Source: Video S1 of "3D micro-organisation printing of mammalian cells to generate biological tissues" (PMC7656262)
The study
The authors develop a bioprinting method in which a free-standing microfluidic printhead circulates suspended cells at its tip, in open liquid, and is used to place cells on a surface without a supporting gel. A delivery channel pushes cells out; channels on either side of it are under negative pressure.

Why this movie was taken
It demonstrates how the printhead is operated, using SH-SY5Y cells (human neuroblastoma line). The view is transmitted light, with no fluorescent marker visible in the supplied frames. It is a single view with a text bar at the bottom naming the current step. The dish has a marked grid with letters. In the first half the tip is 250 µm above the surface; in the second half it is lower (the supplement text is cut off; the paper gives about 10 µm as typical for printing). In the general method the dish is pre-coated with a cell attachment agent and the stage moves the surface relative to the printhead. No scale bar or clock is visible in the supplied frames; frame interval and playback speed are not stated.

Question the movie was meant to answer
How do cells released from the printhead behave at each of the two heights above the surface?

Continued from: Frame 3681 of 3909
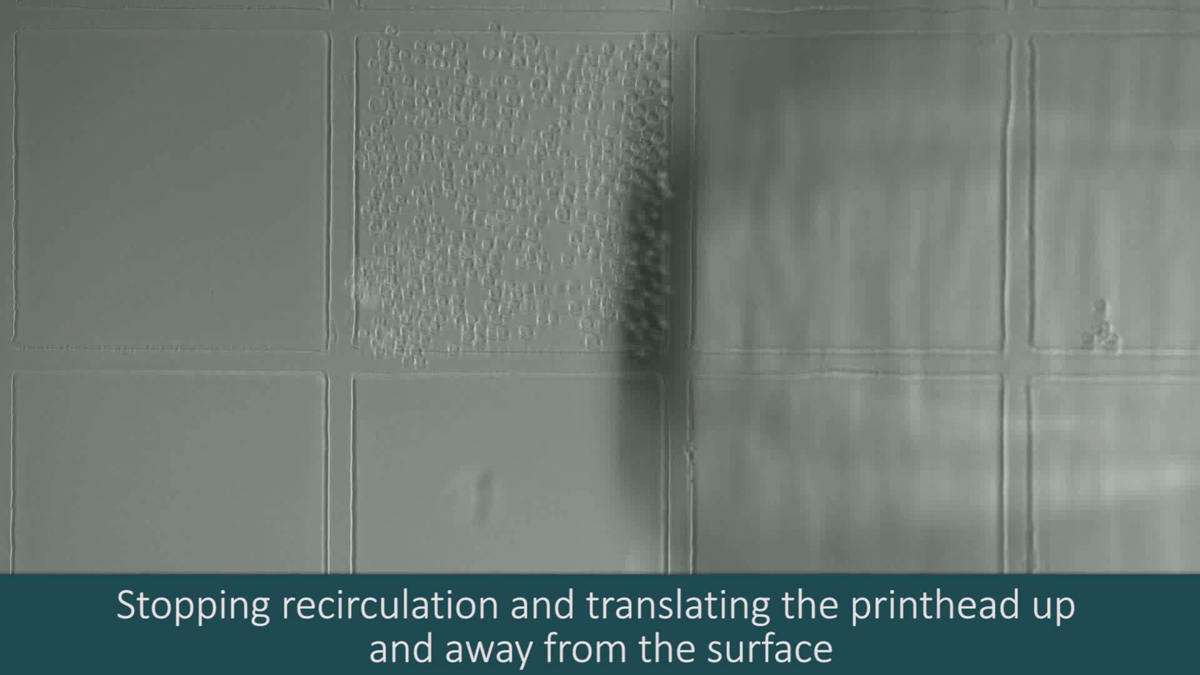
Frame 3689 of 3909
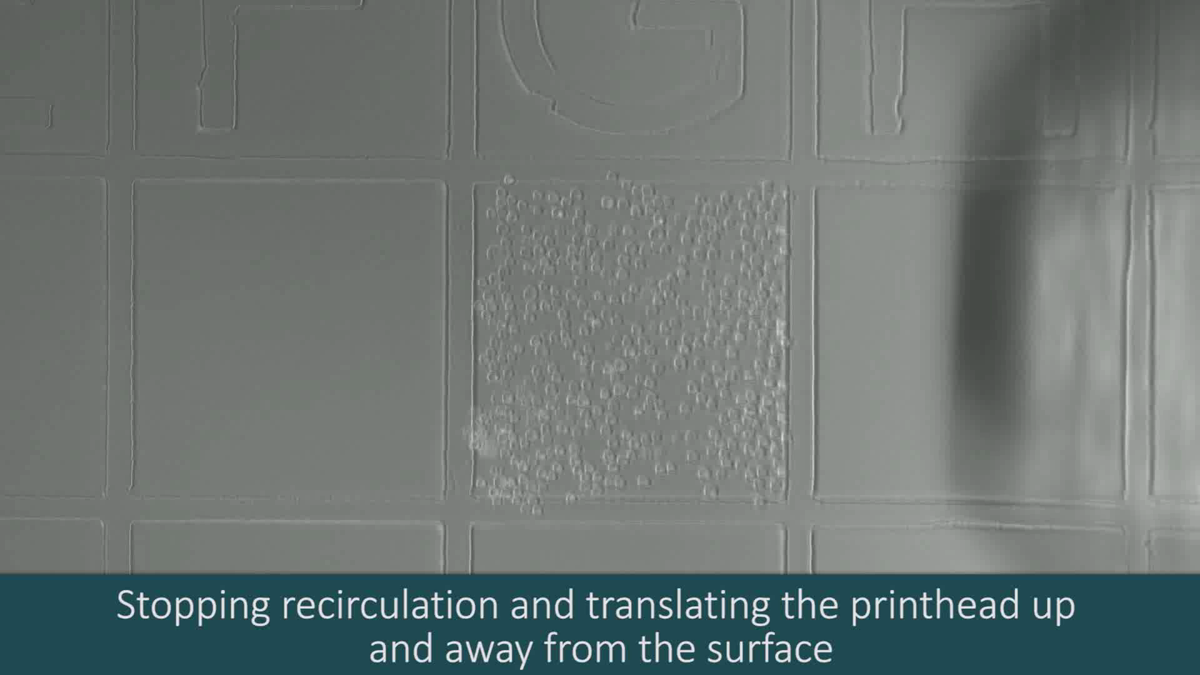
The printed SH-SY5Y cells hold on through a quick stage shift that brings the patch to mid-view: cells, gaps and the soft clump at the far edge all travel with the grid as one rigid pattern. This is a modest test, since liquid next to the dish moves with it, but unattached cells would be likelier to lag or scatter.

The printhead's shadow meanwhile passes off the patch's near edge and into the neighbouring square, so the last-printed cells are evenly lit for the first time since the retreat began. They are still round and unpeeled, with a few brighter, overlapping cells along the grid line that are probably small pile-ups.

The strip of neighbouring surface now clear of the printhead's shadow shows no cells, better evidence than my earlier views through the tip that release stayed confined to the printed square. The small distant cluster has left the view, so its fate cannot be followed. Spreading is not visible.

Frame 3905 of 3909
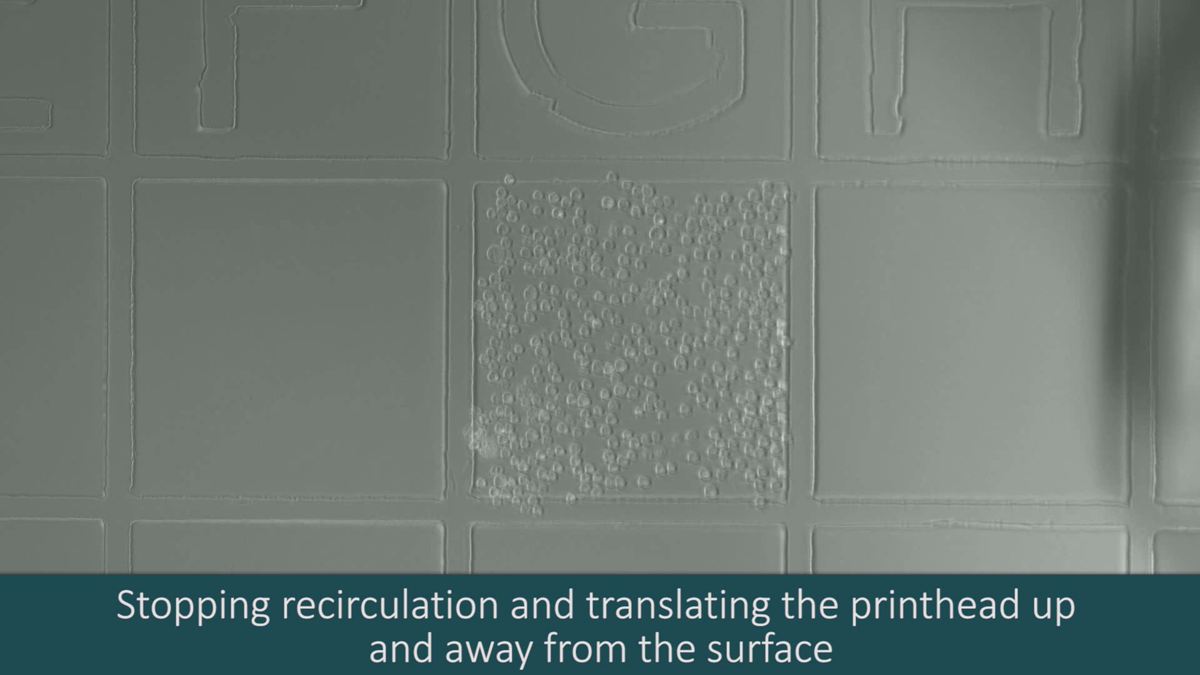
The printed SH-SY5Y cells now rest in nearly undisturbed medium and keep their arrangement. The printhead makes a last short retreat early on and then stops, while every cell, gap and the soft clump stays in place on the grid. Stillness alone cannot prove adhesion, because gravity would also hold cells in quiet liquid; the better evidence is that they stayed put through printing flow and stage shifts.

The neighbouring square is now almost fully clear of the printhead's shadow and empty, and no late cells settle there. This weakens my earlier concern that cells shed during the lift were still sinking, though the elapsed time is unknown.

Together, the two halves fit height as the switch: cells circulated at both heights, but left no visible deposit when the tip was raised and a confined patch when it was low. The raised run remains somewhat weaker evidence, since cells there came in bursts, could not be followed one by one, and may have been fewer. The cells remain round, so the movie ends with a placed cell layer that has not visibly spread or become tissue.

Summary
Detached SH-SY5Y cells must touch a surface before they can adhere, and the printhead controls that by height. Its delivery channel releases cells, its flanking channels draw liquid back, and the gap to the dish probably decides between recapture and contact. The printhead rose to the stated 250 µm (from about frame 288), and the dish was then swept beneath it. From about 568 to 1177, cells appeared outside the middle opening in bursts, often arching toward the upper opening, and vanished within about 60 µm of the tip. When focus returned to the surface by frame 1513, no cells lay in view. After the descent (about 1520–1737), the first cells appeared at the outlet by 1865, and rounded cells stayed on the dish by 2081. Repeated passes laid strips side by side. The movie cross-fades past several strips (about 2980–3020) to a sheet nearly filling one grid square, and the patch was complete by 3553. The printhead then lifted and retreated, while the cells kept their arrangement through stage shifts to frame 3905. They remained round, in a mostly single layer, so the movie shows placement and early attachment, not visible spreading or tissue formation.

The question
The movie answers largely. At low height cells land beside the outlet, travel with the dish and build a confined patch (frames 2081, 2577, 3065, 3577), though rounded objects lodged briefly in the upper opening (about 2850–2899) suggest suction still recaptures some. At 250 µm cells do circulate, as bursts confined to the tip (568–1177), yet no plume drifts off and the surface stays bare after scanning (1513). This fits recapture and argues against an empty stream. Single cells could not be followed back into an opening, the number released at each height is unknown, and cells lost outside the view could be missed. Both heights come from the captions and paper, not from measurement. One run in a fixed order supports height as the switch but does not prove it.

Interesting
First, cells resist nearby flow while still round. A few early bonds, coating-mediated or integrin-based, may suffice before spreading. I am confident they stay put, but unsure why. Ramping shear at set times after landing, with and without coating or integrin-blocking antibody, would test this.

Second, cells often sit in clusters separated by bare gaps. They may leave the outlet already grouped, or landed cells may catch later arrivals through cell–cell adhesion. The bursts at 250 µm, where nothing lands, show that delivery itself is uneven and favour the first, but do not exclude the second. High-speed imaging of the outlet, comparing filtered single cells and calcium-free medium, would separate these.

Third, a soft, raised-looking clump persists at the patch edge furthest from the tip (3625–3905). It could be stacked cells, or dying cells held by released DNA, which could lower viability locally. My confidence in either is low. Focus stacks, a viability dye and DNase treatment would distinguish them, and later imaging would show whether neighbours spread or extend processes.

